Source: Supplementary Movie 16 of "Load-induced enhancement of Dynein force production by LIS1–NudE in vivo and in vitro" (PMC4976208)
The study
The authors hold single moving lipid droplets in a stationary optical trap inside living COS1 cells and test how motor-driven transport behaves under load, and what the dynein regulators LIS1, NudE/NudEL and dynactin do in it.

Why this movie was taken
It is an example from cells treated with siRNA against both NudE and NudEL (filmed about 48 h after transfection). The images appear to be differential interference contrast (DIC), with no fluorescent marker; lipid droplets have a bright side and a dark side. The trap is fixed near the centre of the field; the label "Trapped" points to the held droplet. "Plus Ends" marks the microtubule plus-end side, which in these cells is mostly towards the periphery; minus ends lie towards the cell centre. An attempt is a movement away from the trap centre. Single panel, scale bar 1 µm. A time stamp is printed at the bottom, but its format is not explained and the frame interval is not stated.

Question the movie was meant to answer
How does a lipid droplet held in the trap behave when NudE and NudEL are reduced, and does it leave the trap?

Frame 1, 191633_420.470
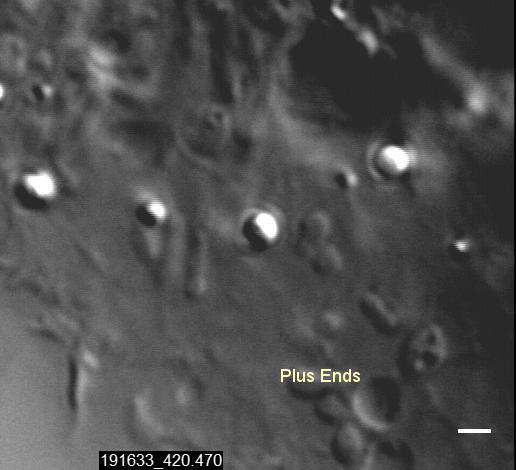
This is the cytoplasm of a living COS1 cell, where lipid droplets, neutral-fat stores wrapped in a phospholipid monolayer, are hauled along microtubules by opposing motors. Kinesin pulls toward the plus ends, here mostly the periphery, and dynein pulls toward the minus ends near the cell centre. The fat refracts light more strongly than the cytosol, so several droplets stand out sharply in DIC without any label, the larger ones about 1 µm across, among fainter vesicles and elongated organelles that may be mitochondria.

In other work, NudE and NudEL bind dynein and recruit LIS1, which helps the motor keep hold of its track under load. An optical trap supplies that load by drawing a displaced droplet back toward its centre, so motors must out-pull it to escape. With both NudE and NudEL reduced, the experiment asks whether the droplet's motors, dynein above all, can still sustain force against the trap.

No droplet is marked as trapped yet. The one nearest the middle of the field, roughly 1 µm wide, is the likely candidate, but a single frame cannot show whether it is held, moving or idle. The droplets are well separated, so a directed excursion should be easy to tell from a collision with a neighbour.

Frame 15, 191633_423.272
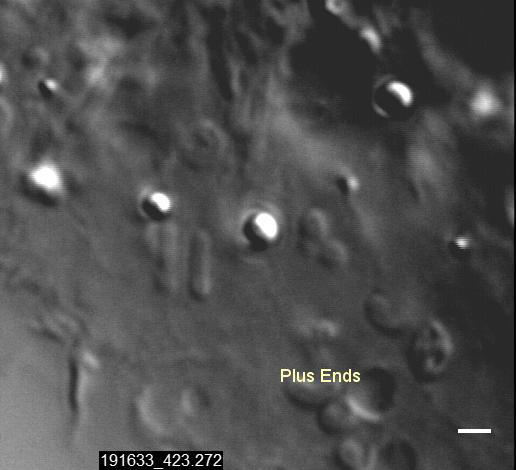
Unloaded transport still works in this cell. The large droplet beside the central one travels about 1.9 µm in roughly 2.8 s, if the clock reads in seconds, averaging about 0.7 µm/s. The run is directed but not uniform: it peaks near 1 µm/s for about 1.2 s and then slows to roughly 0.4 µm/s. This directed run away from the marked plus-end side suits motor hauling better than diffusion. Dynein is the probable driver, although the local microtubule's polarity is not visible and a kinesin on an oppositely oriented track could do the same. A blurred, refractile body stays behind as the droplet leaves, so the two probably overlapped at different depths rather than one droplet splitting.

The central droplet stays within about 0.01 µm, whereas nearby organelles and small droplets jitter by several times more. Such stillness suits holding by the trap better than idle motors, although the droplet is still unlabelled and a firm tether could also fix it. Droplets on its other side shift together by about 0.3 µm, suggesting local cytoplasmic flow or shared drag. A focus change late in the interval sharpens some organelles without implying that they changed.

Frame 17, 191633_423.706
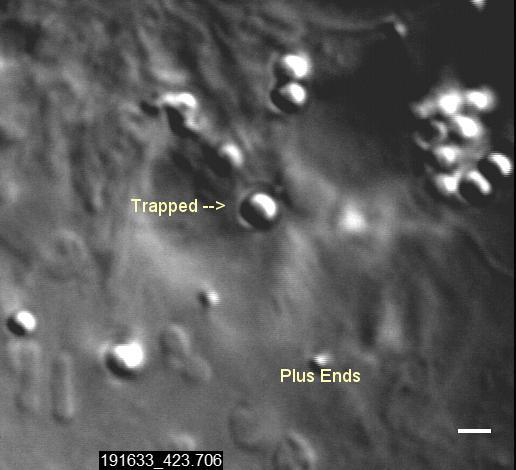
The droplet now under load is the one that made the minus-end-directed run earlier. The whole cytoplasm, immobile organelles included, jumps by about 5.4 µm because the stage moved, carrying that droplet into the fixed trap; it lands within about 0.1 µm of where the stage shift alone would put it. The held droplet shows no resolvable excursion during the last 0.2 s, which is too short to tell whether its motors are stalled, detached or about to pull.

The previously central droplet has begun to move as the stage carries it away. Relative to nearby organelles it shifts roughly 0.4 µm toward the plus-end side in about 0.4 s, close to 1 µm/s, while a neighbouring droplet hardly moves. A kinesin is the probable driver. Motion that starts together with the stage shift suggests that the trap had been holding this droplet and its load was then removed, although it sat about 0.6 µm from the newly held droplet's position, and a chance start is possible.

Pairs and a dense cluster of droplets, brought into view on the minus-end side, probably lie nearer the cell centre.

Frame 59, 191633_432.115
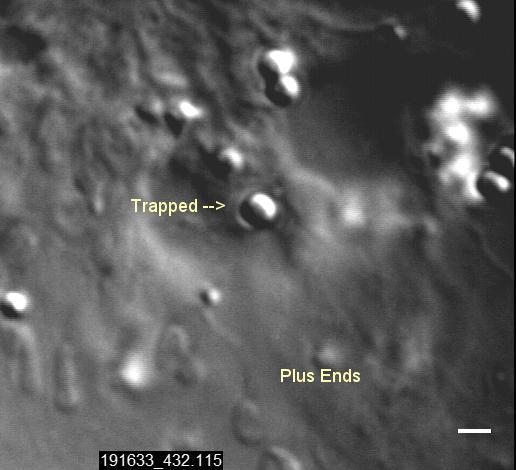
The held droplet does not escape, and it shows no clear, sustained displacement from the trap centre over about 8.4 s if the clock reads in seconds. At its earlier free-running speed it would have covered nearly 6 µm, so transport that worked without load is not overcoming the trap. Weakened load-bearing by dynein when NudE and NudEL are low would fit. Motor detachment, or a trap simply stronger than the engaged motors, would fit too. Displacements beyond about 0.07 µm are absent after capture, though attempts shorter than a frame could be missed, and this movie has no control cell.

The surroundings remain mobile. The previously central droplet shifts roughly another 0.5 µm toward the plus-end side, mostly in the first 1.4 s, then blurs as it apparently leaves the focal plane. A smaller droplet nearby hops about 0.5 µm the other way and largely stops. These short, opposed moves suggest motors rather than stage drift, whereas the slower shifts of the pair and cluster could be cytoplasmic flow.

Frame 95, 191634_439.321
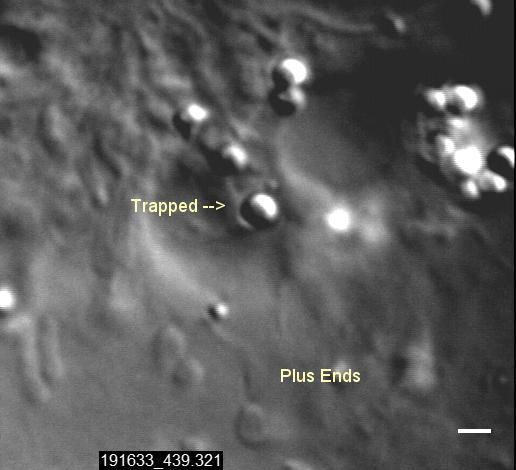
The motors on the held droplet still do not move it out. It stays at the trap centre with no sustained excursion for another 7.2 s, about 15.6 s in all if the clock reads in seconds. The trap may pull it back before motors build a visible displacement, or no motors may be engaged. Longer failure fits poor dynein persistence under load when NudE and NudEL are low, but does not prove it.

Motility outside the trap continues. A defocused body, probably the previously central droplet, moves about 1.8 µm in 3.6 s away from the plus-end label before fading from focus. If it is that droplet, it has reversed, plausibly by a handover from kinesin to dynein, so unloaded transport seems preserved.

The small droplet below the trap creeps about 0.5 µm toward the plus-end side. The droplet pair overlaps and then separates again without fusing, and the cluster resolves into individual droplets, consistent with rotation or changes in depth.

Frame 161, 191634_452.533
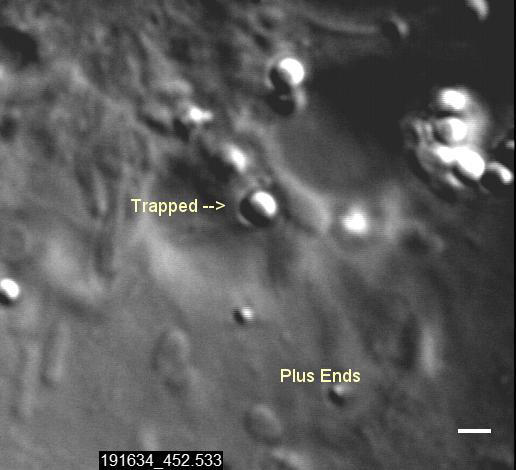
The motors on the held droplet still do not overcome the trap, but it no longer stays exactly centred. For about 11 s it holds within 0.03 µm; from about 450.5 it moves some 0.06–0.07 µm away from the plus-end side and keeps that offset to the end of the interval, about 29 s after capture. Adjacent cytoplasm does not shift with it. A weak minus-end-directed pull balanced by the trap would fit, plausibly by dynein that cannot build enough force with little NudE and NudEL. A push or tether from a neighbouring organelle could also displace it so slightly.

Transport outside the trap persists. The small droplet backs up about 0.3 µm over some 6.6 s, then moves roughly 0.8 µm in the next 6.6 s, mostly sideways. At about 0.1 µm/s, this could be intermittent motor pulling or cytoplasmic drag.

Within the cluster, two neighbouring droplets turn about each other by nearly a quarter circle, mostly late, without dispersing. Unequal motor pulls or local flow could turn them while contacts or crowding keep the group together.

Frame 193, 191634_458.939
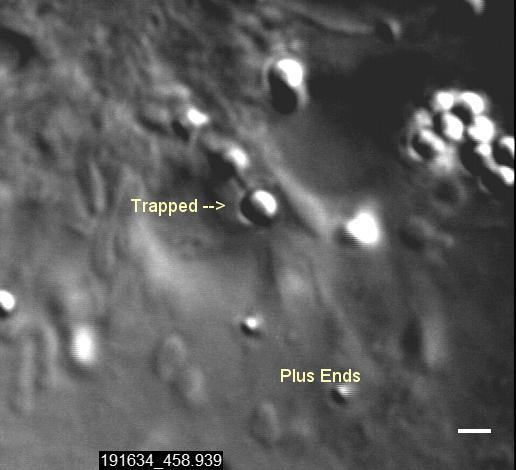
The motors on the held droplet still fail to carry it off, about 35 s after capture if the clock reads in seconds. It remains displaced by about 0.08 µm away from the plus-end side, fluctuating between roughly 0.05 and 0.11 µm and rising toward the end. Motors pulling weakly against the trap without winning would produce this, and it fits poor dynein force build-up with little NudE and NudEL. Contact with a neighbouring organelle remains an alternative.

Unloaded transport continues on the far side of the cytoplasm. A refractile body, probably a droplet, comes into focus about 4 s in, runs roughly 1 µm toward the plus-end side in 1.2 s, then slows sharply. The speed and the abrupt slowing suggest a kinesin run ending in a pause or detachment. The small droplet below the trap creeps about 0.35 µm the same way, mostly early, then stalls.

The cluster keeps tumbling: its droplets exchange positions and depths until a ring-like arrangement is resolved, yet none leaves. Local motor pulls or cytoplasmic stirring could drive this, with contacts or crowding holding the group together.

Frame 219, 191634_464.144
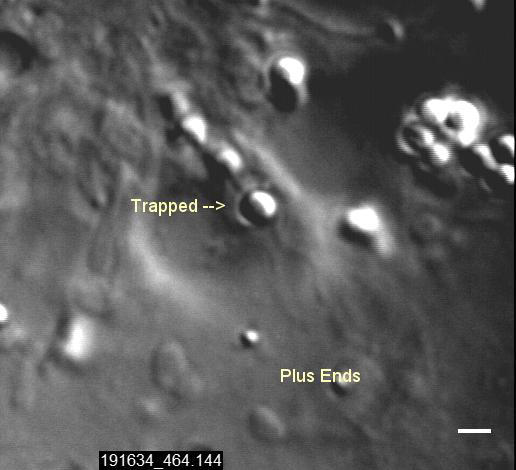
The held droplet's motors still do not carry it off, about 40 s after capture if the clock reads in seconds. Its displacement away from the plus-end side peaks near 0.12 µm about 1 s in, then falls to roughly 0.08 µm within 0.6 s and stays at 0.05–0.08 µm for most of the interval. A partial slip of a loaded motor would look like this, though the movie reports no motor directly. Its small upstream neighbours, on the side away from the plus-end label, come into a row pointing at it, one shifting roughly 0.3 µm toward it. They may share a microtubule bundle that passes near the trap, although no filament is visible.

Motion outside the trap is slow and not uniform. The small droplet below the trap wavers for about 2.6 s, then creeps roughly 0.4 µm toward the plus-end side, consistent with intermittent motor pulling or drag.

The droplet pair beyond the trap reorients: one bright body elongates, resolves into two touching droplets, then one overlies a blurred partner, so they roll about each other without visible fusion. The cluster also keeps rearranging in depth and stays together. Several organelles fade, probably through depth changes, not loss.

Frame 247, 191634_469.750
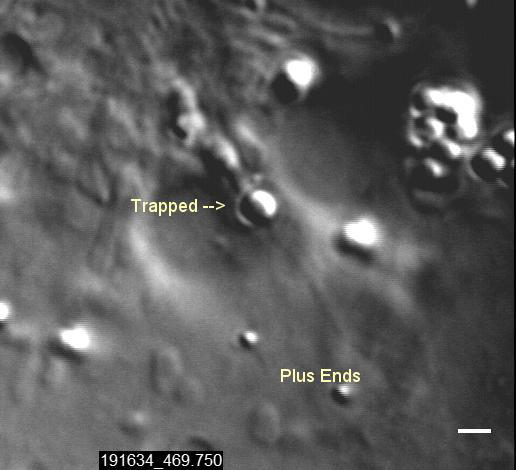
The held droplet's motors still generate no escape, about 46 s after capture if the clock reads in seconds. It keeps a lasting offset of about 0.06–0.10 µm away from the plus-end side, neither growing into a run nor returning to the earlier centre. This prolonged stalemate is compatible with dynein that engages but cannot raise its force when NudE and NudEL are low, and equally with a slight push or tether from a neighbour.

The upstream row lasts only briefly: its droplets blur and shift slightly back from the trap, which weakens my suggestion of a shared microtubule bundle. The small droplet below the trap stalls, while the one near the plus-end label creeps about 0.25 µm outward. In the pair beyond the trap, the partner drops out of view within 2 s and the bright droplet shifts about 0.3 µm toward the plus-end side, suggesting rolling in depth rather than fusion.

The cluster stays together as another droplet resolves at its lower edge, probably from a different depth. Late on, a gap opens between it and the neighbouring droplets, so contact between the groups is loose and reversible.

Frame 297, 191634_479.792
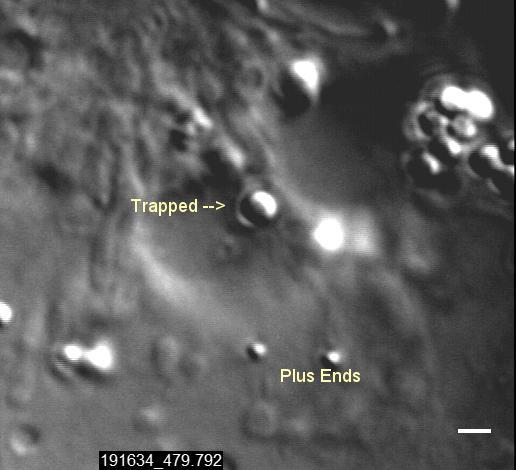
The held droplet's motors still do not pull it free, about 56 s after capture if the clock reads in seconds. It stays about 0.08 µm off its earlier position, away from the plus-end side, with one rise to about 0.10 µm near 476–477 that drops back within about 0.2 s. A weak pull with a brief slip fits, but so does a jostling neighbour.

Unloaded transport is clearer. The small droplet by the plus-end label sits almost still for over 5 s, then runs about 1.3 µm inward in 1.8 s, averaging roughly 0.7 µm/s, and slips back slightly, for a net shift of about 1.1 µm. That resembles the earlier minus-end-directed run and suggests that dynein can still move small cargo with NudE and NudEL reduced. Over the same interval, the small droplet below the trap shifts about 0.4 µm outward, so bulk flow cannot explain both.

The bright droplet beyond the trap drifts about 0.9 µm toward it, fastest at the end, when a blurred partner reappears beside it; this supports overlap in depth over fusion. The neighbouring droplets touch the cluster again as it keeps rearranging, confirming that their contact is reversible.

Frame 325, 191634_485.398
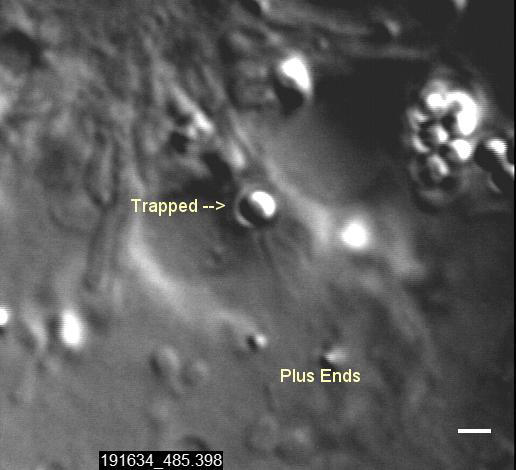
The held droplet's motors still do not free it, about 62 s after capture if the clock reads in seconds. Its offset away from the plus-end side shrinks to about 0.05 µm, then at 483.4 collapses almost to the earlier centre within 0.2 s. Over the next 0.6 s it returns to about 0.06 µm, now also shifted slightly sideways. A sudden release and renewed displacement resemble motor detachment followed by rebinding, though a breaking contact could do the same.

Elsewhere, the two touching droplets toward the cell margin, far from the trap, come to overlap as one bright body within 2.8 s. That body then moves about 1.2 µm away from the plus-end side in a further 2.8 s, fastest at the start. This resembles a dynein-driven run of joined cargo, but local track polarity is unknown, and fusion cannot be told from stacking in depth.

The small droplet below the trap backs up about 0.3 µm while nearby pale organelles shift slightly the opposite way, arguing against uniform flow. Beyond the trap, the bright droplet moves back outward by about 0.75 µm, mostly in the first second, and hides its partner. The cluster turns abruptly within about 0.8 s, resolving into a rosette without dispersing.

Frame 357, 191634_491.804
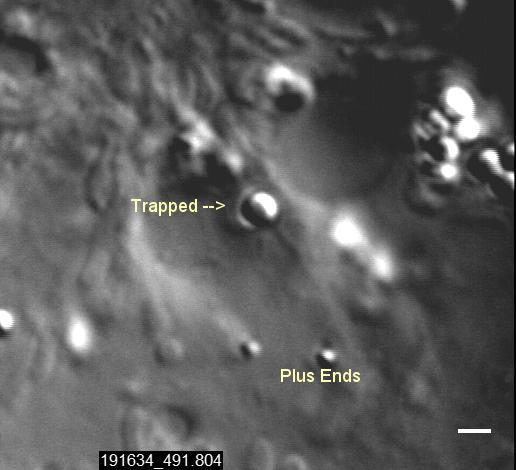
The held droplet's motors still do not free it. It keeps a small offset of about 0.06 µm away from the plus-end side until 489.0, then drops to within about 0.02 µm of the earlier centre in a single 0.2 s step and stays there, about 68 s after capture. The cytoplasm does not jump with it, so a link to the droplet was probably released. A stalled motor letting go would fit an attempt that failed under load, but loss of a neighbour's push would look alike.

Beyond the trap, the bright droplet's partner returns, sharpening from a faint streak into a second body beside it while the bright droplet shifts only about 0.2 µm. This strengthens the case for two unfused droplets rolling through depth.

The cluster's rosette lasts only briefly. Within about 1.2 s its droplets turn into a stacked arrangement, which then largely holds. A sudden motor pull, or release of a contact, could cause such a step more readily than steady flow, although a tilt in depth would look similar.

The small droplet below the trap creeps about 0.3 µm outward, while the one by the plus-end label mainly sharpens in place. Neither makes a fast run, so free transport is intermittent too.

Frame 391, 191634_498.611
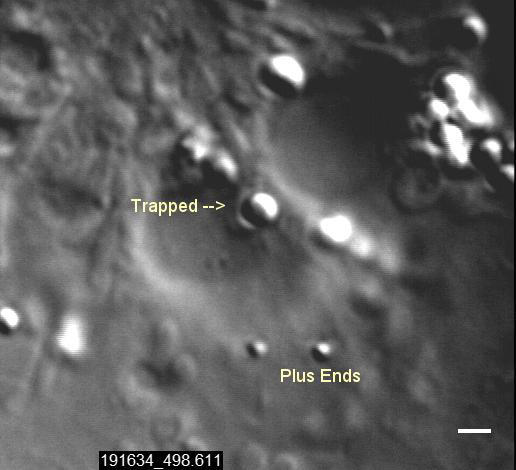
The held droplet's motors still do not free it. It stays at the trap centre for another 6.8 s, about 75 s in all if the clock reads in seconds, with no sustained excursion, so weak load-bearing and absent motor engagement remain indistinguishable.

Beyond the trap, a third body resolves behind the bright droplet and its partner within about 3.4 s. My earlier "pair" is therefore better described as a chain of at least three, probably unfused droplets. The bright one shifts about 0.4 µm toward the trap, perhaps along a track, although contacts could also align them.

A large upstream droplet changes from a blurred ring to a sharp body within 1.2 s. Small free droplets elsewhere stay comparably sharp, so this one probably moved in depth.

The cluster's stack breaks up mainly in the last 3.4 s as its two large droplets come to overlap, yet it remains together. The two small droplets near the plus-end label shift only about 0.2 µm, toward each other, arguing against uniform flow.

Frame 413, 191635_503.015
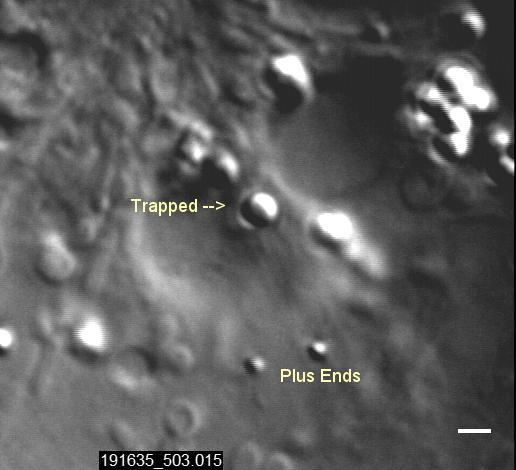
The held droplet's motors still do not free it. Over another 4.4 s, about 79 s in all if the clock reads in seconds, its only displacement is about 0.05 µm, from roughly 499.6 to 502.2, after which it returns abruptly. Its appearance changes at the same time, so a change in depth or an overlapping body is as likely as a brief motor pull.

Free cargo nearer the margin makes short, opposed moves. One bright droplet shifts about 0.7 µm, partly outward, in the first 2 s, then backs up about 0.6 µm. Its neighbour moves outward mostly in the last 0.8 s, as the first retreats, which suggests separate motor pulls rather than shared flow. The small droplet below the trap creeps about 0.5 µm outward, whereas the one by the plus-end label hardly moves.

The chain's second body brightens, blurs into a streak by about 2 s, then partly resolves again, consistent with rolling in depth without fusion. The cluster opens around a dark gap mainly after 2 s, its droplets rearranging without dispersing. A pale, round organelle, perhaps a vacuole, rises into focus late near the margin.

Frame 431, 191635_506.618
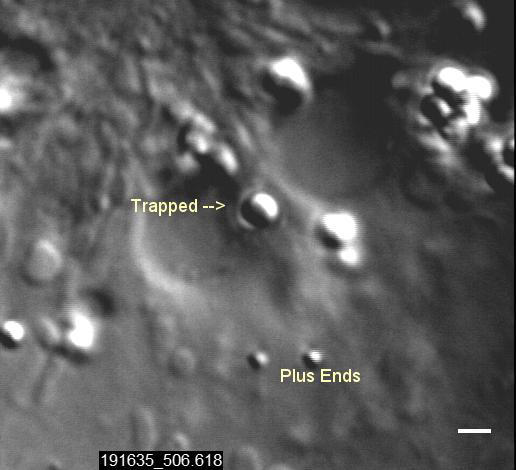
The held droplet's motors still do not free it. It stays at the trap centre for another 3.6 s, about 83 s in all if the clock reads in seconds, with no sustained excursion, so weak load-bearing and absent motor engagement remain indistinguishable.

Transport outside the trap continues. The pale, vacuole-like organelle near the margin appears to move about 2 µm away from the plus-end label, mostly in the last 1.8 s, ending beside a bright droplet. That is fast enough for a motor-driven run, plausibly by dynein, although the organelle partly blurs on the way. The small droplet by the plus-end label creeps about 0.3 µm outward, mainly late.

The chain loosens: its blurred far body separates within 0.6 s and fades from focus, while the second body sharpens into a distinct droplet against the bright one. This supports reversible contacts without fusion. The cluster rearranges sharply around 1.2–1.8 s, closing its dark gap, and stays together.

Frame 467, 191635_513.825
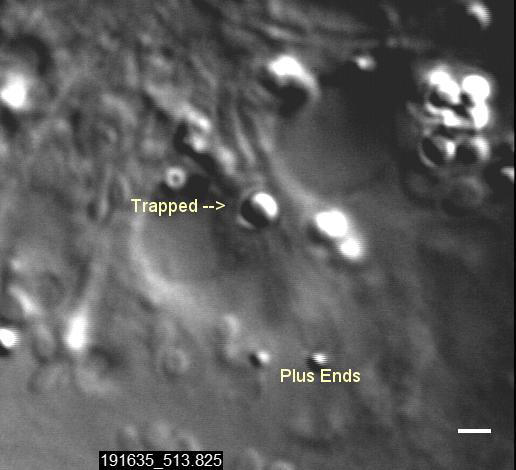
The held droplet's motors still do not free it. It stays at the trap centre for another 7.2 s, about 90 s in all if the clock reads in seconds, with no sustained excursion, so weak load-bearing and absent motor engagement remain indistinguishable.

The small droplets upstream loosen further. One creeps about 0.6 µm out of their row and sharpens into a ring-like body after about 4 s, consistent with weak pulling or cytoplasmic drag plus a change in depth. The droplet by the plus-end label shifts about 0.25 µm, then returns within 1.2 s while its neighbour hardly moves, suggesting a local tug rather than bulk flow.

Two droplets resolve at the cluster's lower edge, mainly in the last 2.4 s, probably by rolling up from another depth. The neighbouring group withdraws just before, but exchange between them cannot be traced.

Several pale, round organelles are now in focus near the margin, so motile vacuole-like bodies share this region with the droplets.

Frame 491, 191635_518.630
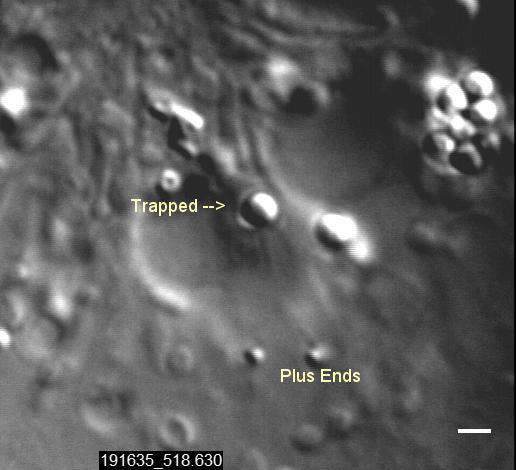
The held droplet's motors still do not free it. It stays at the trap centre for another 4.8 s, about 95 s in all if the clock reads in seconds, with no sustained excursion, so weak load-bearing and absent motor engagement remain indistinguishable.

Free transport is still visible toward the margin. The bright, streak-like droplet there appears to shift about 0.9 µm away from the plus-end side, mostly in the first 1.6 s, then stalls and dims. A short dynein-driven run is plausible, although it blurs on the way. The two small droplets near the plus-end label shift only about 0.2 µm.

Upstream, the large droplet progressively loses focus while an elongated body nearby sharpens after about 2 s. Small free droplets elsewhere stay comparably sharp, so these cargoes probably moved in depth. The cluster opens into separate droplets after about 3 s. A neighbouring group swings in beside it from about 1.6 s, then largely withdraws, another loose, reversible contact without visible fusion.

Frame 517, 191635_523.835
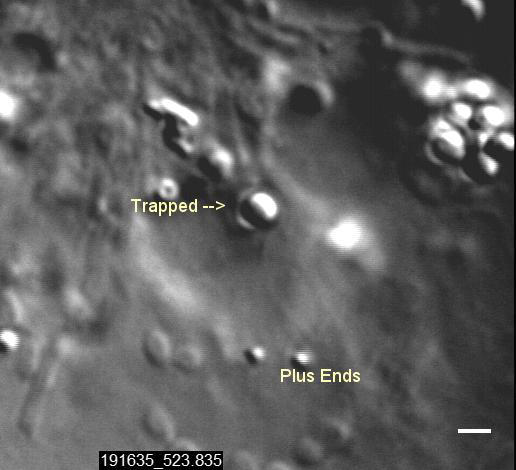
The held droplet's motors still do not free it. It stays at the trap centre for another 5.2 s, about 100 s in all if the clock reads in seconds, with no sustained excursion, so weak load-bearing and absent motor engagement remain indistinguishable.

The small droplet by the plus-end label moves about 0.45 µm toward its neighbour, in an early step and then a slow creep. The neighbour stays put, suggesting a local motor pull rather than shared flow.

Beyond the trap, the chain's bright droplet and partner blur mainly after 2.6 s, just as a cell-body contour blurs and a slender organelle, possibly a mitochondrion, appears near the margin. The trapped droplet and the small one below it sharpen slightly at the same time, so a shared focus change is more likely than a structural change in the chain.

The cluster rearranges throughout, with another droplet entering view beside it, but does not disperse.

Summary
In this NudE/NudEL-depleted COS1 cell, kinesin and dynein probably haul lipid droplets along microtubules, and the trap adds an opposing load. The clock's prefix advances about once per 60 s of its decimal reading, so I read that as seconds. At 420–423, before trapping, the droplet beside the central one ran about 1.9 µm away from the plus-end side at roughly 0.7 µm/s, suggesting dynein. By 423.7 a 5.4 µm stage move had placed this droplet in the trap. It remained within about 0.12 µm of its starting position to 523.8, about 100 s, without escape. From about 450.5 to 489.0 it was mostly offset by 0.05–0.12 µm away from the plus-end side, with abrupt falls at 483.4 and 489.0.

Free cargo stayed intermittently mobile. One small droplet ran about 1.3 µm inward within 1.8 s near 476–478. Another moved about 1.7 µm outward between 439.3 and 479.8, too slowly and unevenly to separate weak motor pulling from drag. A droplet cluster rearranged throughout without dispersing, and a chain beyond the trap repeatedly overlapped and separated, without demonstrable fusion.

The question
The movie answers this partly. This droplet does not leave the trap. By contrast, in another movie of the study, shown as an example of force adaptation and escape, a droplet held for about 13 s then moves more than 1 µm toward the cell centre. Here the only candidate attempt is the small offset for nearly 40 s. It collapses within 0.2 s at 483.4, re-forms within 0.6 s, and collapses again at 489.0; attempts shorter than a frame could be missed.

It does not show why. The earlier run suggests the droplet had working motors. In later work from this line, loss of NudEL, or of NudE and NudEL together, abolishes the rise in dynein force and persistence at successive attempts [PMC6335402]. A weak, failing pull fits that, but a neighbour's push, detached motors, an absent track or an overly stiff trap are not excluded. One droplet without a matched control, force record or measured knockdown cannot establish the cause.

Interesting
First, transport may be load-sensitive rather than absent: droplets made free runs near 0.7 µm/s while the trapped one shifted by 0.12 µm at most. Size and local tracks also differ, so I am only moderately confident. The still, central droplet that ran toward the plus-end side at about 1 µm/s as the stage moved may be a second case of release from load. Releasing and re-trapping the same droplet at several trap stiffnesses, with fast position recording, labelled microtubules and control cells, would test this.

Second, the cluster turned in abrupt steps, for example within about 0.8–1.2 s near 485 and 491, yet held together to the end. Motors could pull against droplet–droplet or organelle tethers. I am confident of the cohesion, less so of the cause, since tilting in depth could mimic turning. Three-dimensional droplet imaging with acute motor inhibition or microtubule depolymerisation would help.

Third, the chain beyond the trap made reversible contacts, with at least three bodies apparent by 498.6. This favours surfaces that resist coalescence, although overlap in depth could imitate contact. Two-colour droplet labelling would test lipid mixing, and volumetric imaging would test contact.

